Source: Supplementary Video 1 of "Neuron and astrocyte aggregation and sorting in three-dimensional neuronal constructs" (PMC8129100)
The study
The authors seed dense suspensions of dissociated neurons and astrocytes into narrow slits in a silicone (PDMS) film on a poly-lysine-coated surface, and use experiments and a computer model to study how the cells arrange themselves in three dimensions.

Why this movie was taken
It is the basic description of the culture method. Dissociated neonatal rat cortical cells (40 million cells/ml), a mixture of neurons and glia, were seeded in a slit 2 mm long and 200 µm wide in a 100 µm high PDMS device. Left: phase contrast, with no fluorescent marker, so neurons and astrocytes are not told apart by colour. The day in vitro (DIV) is printed at top left; there is one image per day, DIV 01 to DIV 18 (18 frames). Scale bar 200 µm. Right: a graph, filled in day by day, of the length of the culture measured from the left image, normalized to DIV 1.

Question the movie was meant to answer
How do the shape, size and appearance of the cell mass in the slit behave over the days after seeding?

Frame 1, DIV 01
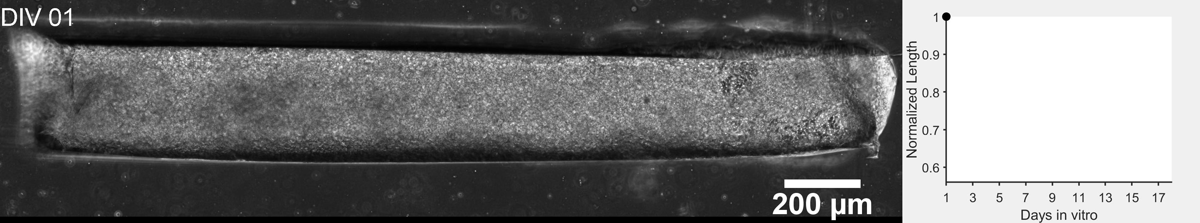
The system is a small piece of cortical tissue rebuilding itself from single cells. Dissociation strips neonatal rat neurons and glia of their processes and most of their contacts; in other cortical cultures, neurons regrow axons and dendrites within days, while astrocytes divide, spread and pull on their surroundings through actomyosin linked to integrins and cadherins. Here a dense suspension has settled into a slit, so most cells touch other cells rather than the poly-lysine floor, which holds cells largely by charge. The shape of the mass should therefore depend on a contest between cell-cell cohesion and contractility on one side and anchorage to the floor and silicone walls on the other. Daily length measurements will show how that contest plays out.

At DIV 1 the cells still have the shape of their mould. They fill the slit almost wall to wall and end to end, with straight margins, and set the reference length of 1. The close-up shows a fairly even, grainy packing of small rounded bodies, with no clusters, bundles or resolvable neurites, though fine processes could be hidden in a layer this thick. Darker, coarser patches near one end probably reflect uneven packing or dead cells. Phase contrast cannot separate neurons from astrocytes.

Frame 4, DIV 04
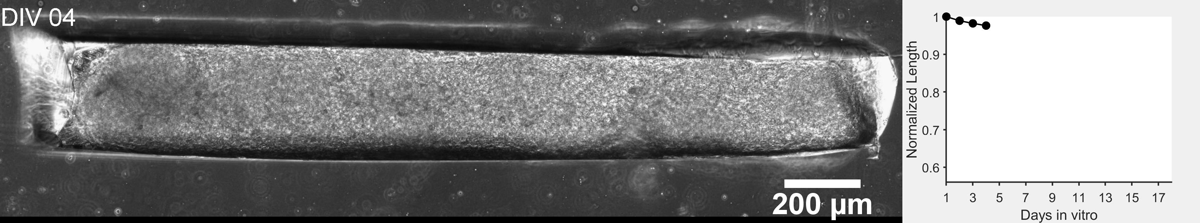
The cells have begun to behave as one cohesive, contractile tissue, pulling away from the mould where their hold is weakest. The mass shortens by only about 2-3%, with the largest daily step first, yet by DIV 3 it has drawn out of both corners at one end, leaving a rounded front where there was a square one. Corners probably yield first because tension along a curved margin pulls inward and few cells there resist it. Bright strands now run from this front to the end wall and across the corner gap. They look like tethers under load, perhaps stretched astrocytes or bundled neurites, though phase contrast cannot say which.

Along the long sides the tissue still lies against the silicone, so anchorage is holding most of the shape. Simple cell loss could also shorten the mass, but rounding with taut strands favours active pulling. The coarse patches at the other end have gone by DIV 3, suggesting that cells closed up uneven packing or that debris cleared.

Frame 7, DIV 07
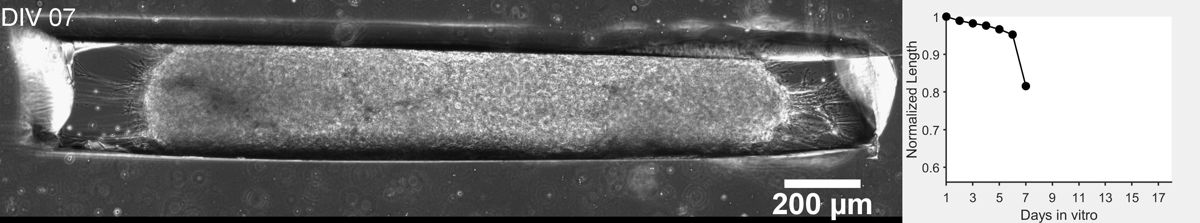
The tissue's grip on its ends has failed, and the contraction it was holding back now shows. Through DIV 6 it crept to about 0.95 of its starting length as the already rounded front thinned into strands and gaps opened beside it, while the other front had only begun to round at one corner. By DIV 7 length drops to about 0.82, with both ends withdrawn into domes. Slow creep followed by a jump suggests that tension built until adhesions began to give way, though daily images cannot show how fast. Both ends drawing back by similar amounts within the same day hints at a shared cause, perhaps rising astrocyte contractility or weakening attachment to the poly-lysine.

Death of the end cells in place looks a poor explanation: the exposed floor holds only scattered rounded cells or debris, so most of those cells probably moved inward with the front. Cell loss inside the mass could still add to the shortening. Long, straight strands still reach the end walls and short branched processes fringe the fronts, probably stretched processes or retraction fibres. The flanks stay near the silicone, so the shortened mass is probably denser or thicker, which this view cannot measure.

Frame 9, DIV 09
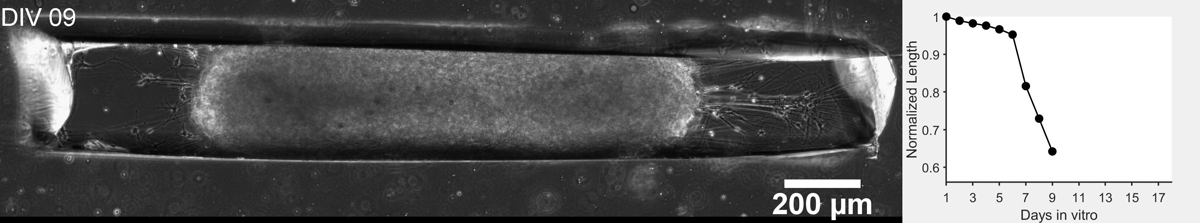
The tissue is still contracting along the slit as a cohesive body, falling from about 0.82 to 0.73 and then 0.64 of its starting length. Two further losses of nearly 0.09 a day after the largest drop suggest not one release but fronts that keep peeling off the floor, with contractility working against adhesion and the tissue's own viscosity.

One front has retreated nearly twice as far as the other, about 230 µm against 125 µm, although it is the one trailing more strands, so those tethers are not an effective brake. They lengthen into straight cables, with cell bodies along them and branched cells and fine processes left behind on the floor; these are probably astrocytes, neurites or both. At the other end, processes fringing the front lengthen by DIV 8 while their outer tips stay put, as expected if the front pulls away from attached tips. By DIV 9 the fine strands there have become fewer branched, cell-bearing cables, and at least one still reaches the end wall.

The width barely changes, so the silicone walls still limit sideways shrinkage. Inside, individual cells become harder to resolve and the fronts look thicker, consistent with compaction or growing height, though defocus could contribute.

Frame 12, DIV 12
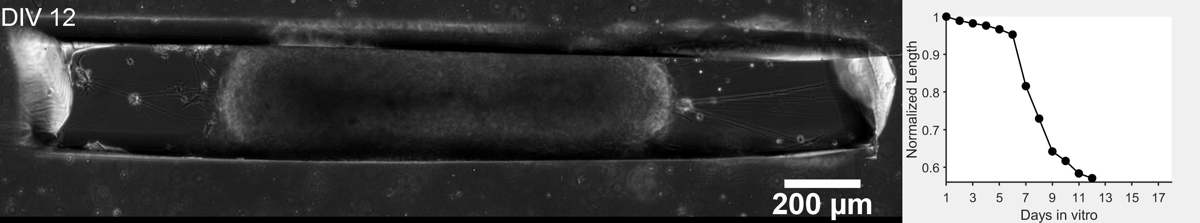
The tissue is running down toward a compact state: it still contracts, but daily shortening falls from nearly 0.09 to about 0.03 at DIV 10 and 11 and 0.013 at DIV 12, leaving it near 0.57 of its starting length. Densely packed cells probably resist further compression, and wall adhesion may add drag, so resistance is catching up with contractility. Both fronts now retreat by similar amounts, so the earlier asymmetry does not persist.

The cells left outside repeat the process in miniature at both ends. At the end with more strands, scattered cells and fibres gather by DIV 11 into a compact node on a few straight cables, and by DIV 12 a similar cluster sits against the front, probably the same node reeled in. Long fibres still reach the end wall. At the other end, branched cells also condense, and by DIV 12 a round cluster hangs in mid-gap on straight cables that run to cells by the front and to the end wall. Adhesion between shafts probably zips these processes into cables, and tension pulls them straight; in mouse olfactory axons, adhesion favours zippering while tension opposes it (PMC5478281).

The core darkens relative to its rim, consistent with thicker, more light-blocking tissue, though the DIV 12 image is dimmer overall.

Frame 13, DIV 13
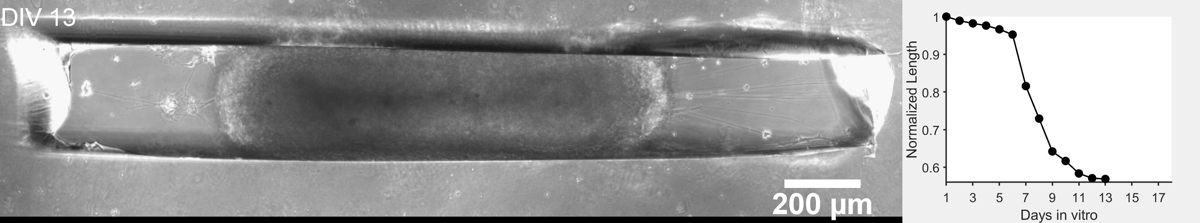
The tissue has almost stopped shortening: length slips by only about 0.002, to just under 0.57, and both domed fronts hold their places. The pull of the cells is probably now nearly balanced by resistance from the packed core and by remaining adhesion to the floor and walls. Weakening contractility could also explain the stall, and one quiet day cannot separate these.

Small-scale rearrangement continues outside. At the end with fewer strands, the round mid-gap cluster of DIV 12 is no longer there. A cluster bristling with short processes now sits closer to the front, joined to it by fibres and joined by one long straight cable to a pair of rounded cells near the end wall. It may be the same cluster drawn inward, or the branched cells already beside the front that have rounded up; daily images cannot confirm which. At the other end, the node beside the front no longer stands apart, perhaps absorbed, while fine fibres still fan out toward the end wall.

The core looks dark mainly against a floor that has become far brighter, so the illumination has changed and this image cannot test whether the tissue is thicker.

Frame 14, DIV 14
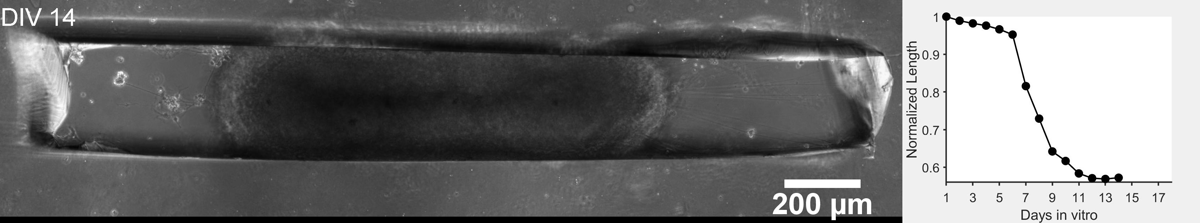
The tissue has settled at a steady length. A second quiet day leaves it at about 0.57 of its starting length, and the tiny upturn at DIV 14 is too small to count as re-expansion. Both domed fronts hold their places and the flanks stay near the silicone, so the DIV 13 stall was not a one-day pause.

A tissue that had stored its contraction elastically should spread back if its pull collapsed. The absence of visible recoil therefore suggests either that contractility still balances resistance, or that cells have remade their contacts and matrix so the compact shape no longer needs much force. Length alone cannot separate these.

Outside the mass, the tethered cluster stays about where it was, still linked to the front, while the rounded cells at the far end of its cable now form a larger clump about 90 µm closer to it. If they are the same cells, the cable has shortened by about half and is reeling them in, so pulling goes on outside after the main mass has stopped. At the opposite end, thin fibres still reach the end wall, with about the same contrast as the day before.

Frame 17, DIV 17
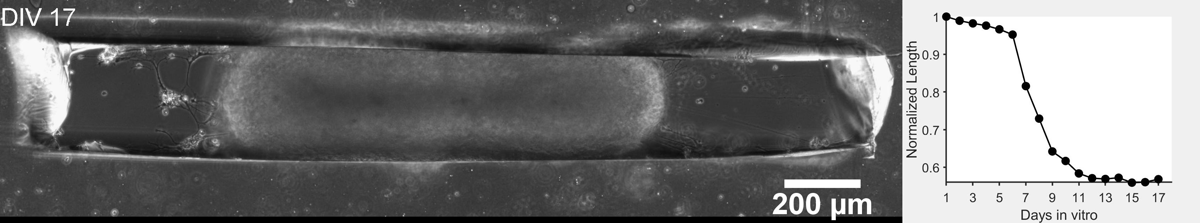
The tissue holds its compact shape while the few cells outside it keep rebuilding their links. Length stays near 0.56-0.57 of the start, with a dip and partial recovery no larger than measurement scatter, and both domes and the flanks stay put. Five days with almost no net change suggest a mechanically stable tissue, whether held by balanced tension or by remodelled contacts and matrix.

At the end with the tethered cluster, the outer clump sits close beside it by DIV 15, branched processes join the group to the front and one cable reaches the end wall. That cable is gone at DIV 16, when two separate clusters remain. By DIV 17 these are joined to each other and to the front, and the upper one sends cables to cells along the side wall. These cells are therefore not just debris: some are probably living glia or neurons still extending and bundling processes. At the other end, the thick cables have dwindled to a few faint fibres, yet that front neither recoils nor advances, so such tethers do not set the length of the main mass.

The core alternates between dark and pale from day to day, even relative to the floor, so its brightness is poor evidence for thickness; optical alignment probably contributes.

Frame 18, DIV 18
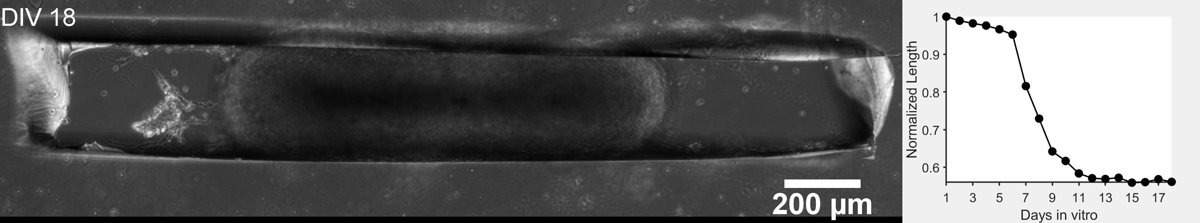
The main tissue stays mechanically settled to the end: length is about 0.56 of the start, within the scatter of the past week, with both domed fronts in place and the flanks still against the silicone. The mass therefore went from slow creep under anchorage, through rapid shortening from DIV 7 to 9, to a decelerating approach and a plateau lasting about a week. That course fits cohesive contraction overcoming end anchorage and then meeting rising resistance, though contractility itself was never measured.

The only clear rearrangement is in the small outside group. Where two clusters sat yesterday there is now one ragged, branched patch, covering more area than both together. A large clump on the side wall, which yesterday's cables reached toward, is also largely gone, so the cells have probably been pulled together into one body; clumps shed or drifting in could also add to it. The patch keeps its links: one arm tapers into a thin process toward cells at the side wall, and others reach the front. Daily images cannot show how the merger happened.

The darker core again matches a dimmer image, so it does not show further compaction.

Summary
Dissociated cortical neurons and glia behave here as one cohesive, contractile tissue whose shape depends on cell pull, anchorage and resistance to packing. At DIV 1 the cells fill the slit and keep its moulded shape. Through DIV 6 anchorage largely holds: the tissue creeps to about 0.95 of its starting length, withdrawing from corners and stretching strands to the end wall. By DIV 7 both ends have let go and rounded into domes, at 0.82; contraction continues to 0.64 at DIV 9. Shortening then slows, reaching 0.57 at DIV 12, probably because packed cells and remaining wall contact resist further compression. From DIV 12 to 18 length stays near 0.56-0.57 without visible recoil, suggesting balanced forces or remodelled contacts and matrix. Cells left outside keep gathering into clusters on cables, and by DIV 18 most of those at one end form a single patch. Astrocyte actomyosin is a likely motor, but neither force nor cell type was measured.

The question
The movie answers clearly for length and outline, and partly for size and appearance. The cell mass goes from a slit-filling rectangle (DIV 1) to a shorter, dome-ended body, losing about 44% of its length: slow creep to DIV 6, rapid shortening from DIV 7 to 9, deceleration to DIV 12, then a plateau to DIV 18. Its width changes little. Its surface turns from even and grainy (DIV 1, 7) to a poorly resolved core with a distinct rim (DIV 12, 18), consistent with compaction, though varying brightness and optics limit this. Height, volume and cell number are not visible, and this is one culture.

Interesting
First, both ends come away between DIV 6 and 7, although one had been receding from its corners since DIV 3. This suggests that tension crosses an adhesion threshold or that attachment weakens throughout the slit. Confidence is moderate, because images are daily. Hourly imaging with traction measurement, blebbistatin, or stronger coatings such as laminin would separate these.

Second, the ends retreat while the flanks stay near the silicone. Side adhesion may hold the width, or the long, narrow shape may make shortening mostly axial; the lost length may become height, density or dead cells. The authors' simulation (Supplementary Video 2) does the opposite in outline, narrowing to about half while shortening only slightly, which hints that the real side walls hold cells in a way the model's do not. The pattern is clear, its cause uncertain. Confocal volumes, cell counts, non-adhesive walls and different slit widths would test it.

Third, the plateau persists while outside cells still gather, form cables and lose them, and while the thick cables at one end dwindle to faint fibres. Those tethers therefore do not set the length of the main mass. The plateau may need continuing force or be fixed by remodelled matrix; confidence in either is low. Laser cuts or blebbistatin after DIV 14 would test for recoil, and GFAP and βIII-tubulin staining would identify the cables.

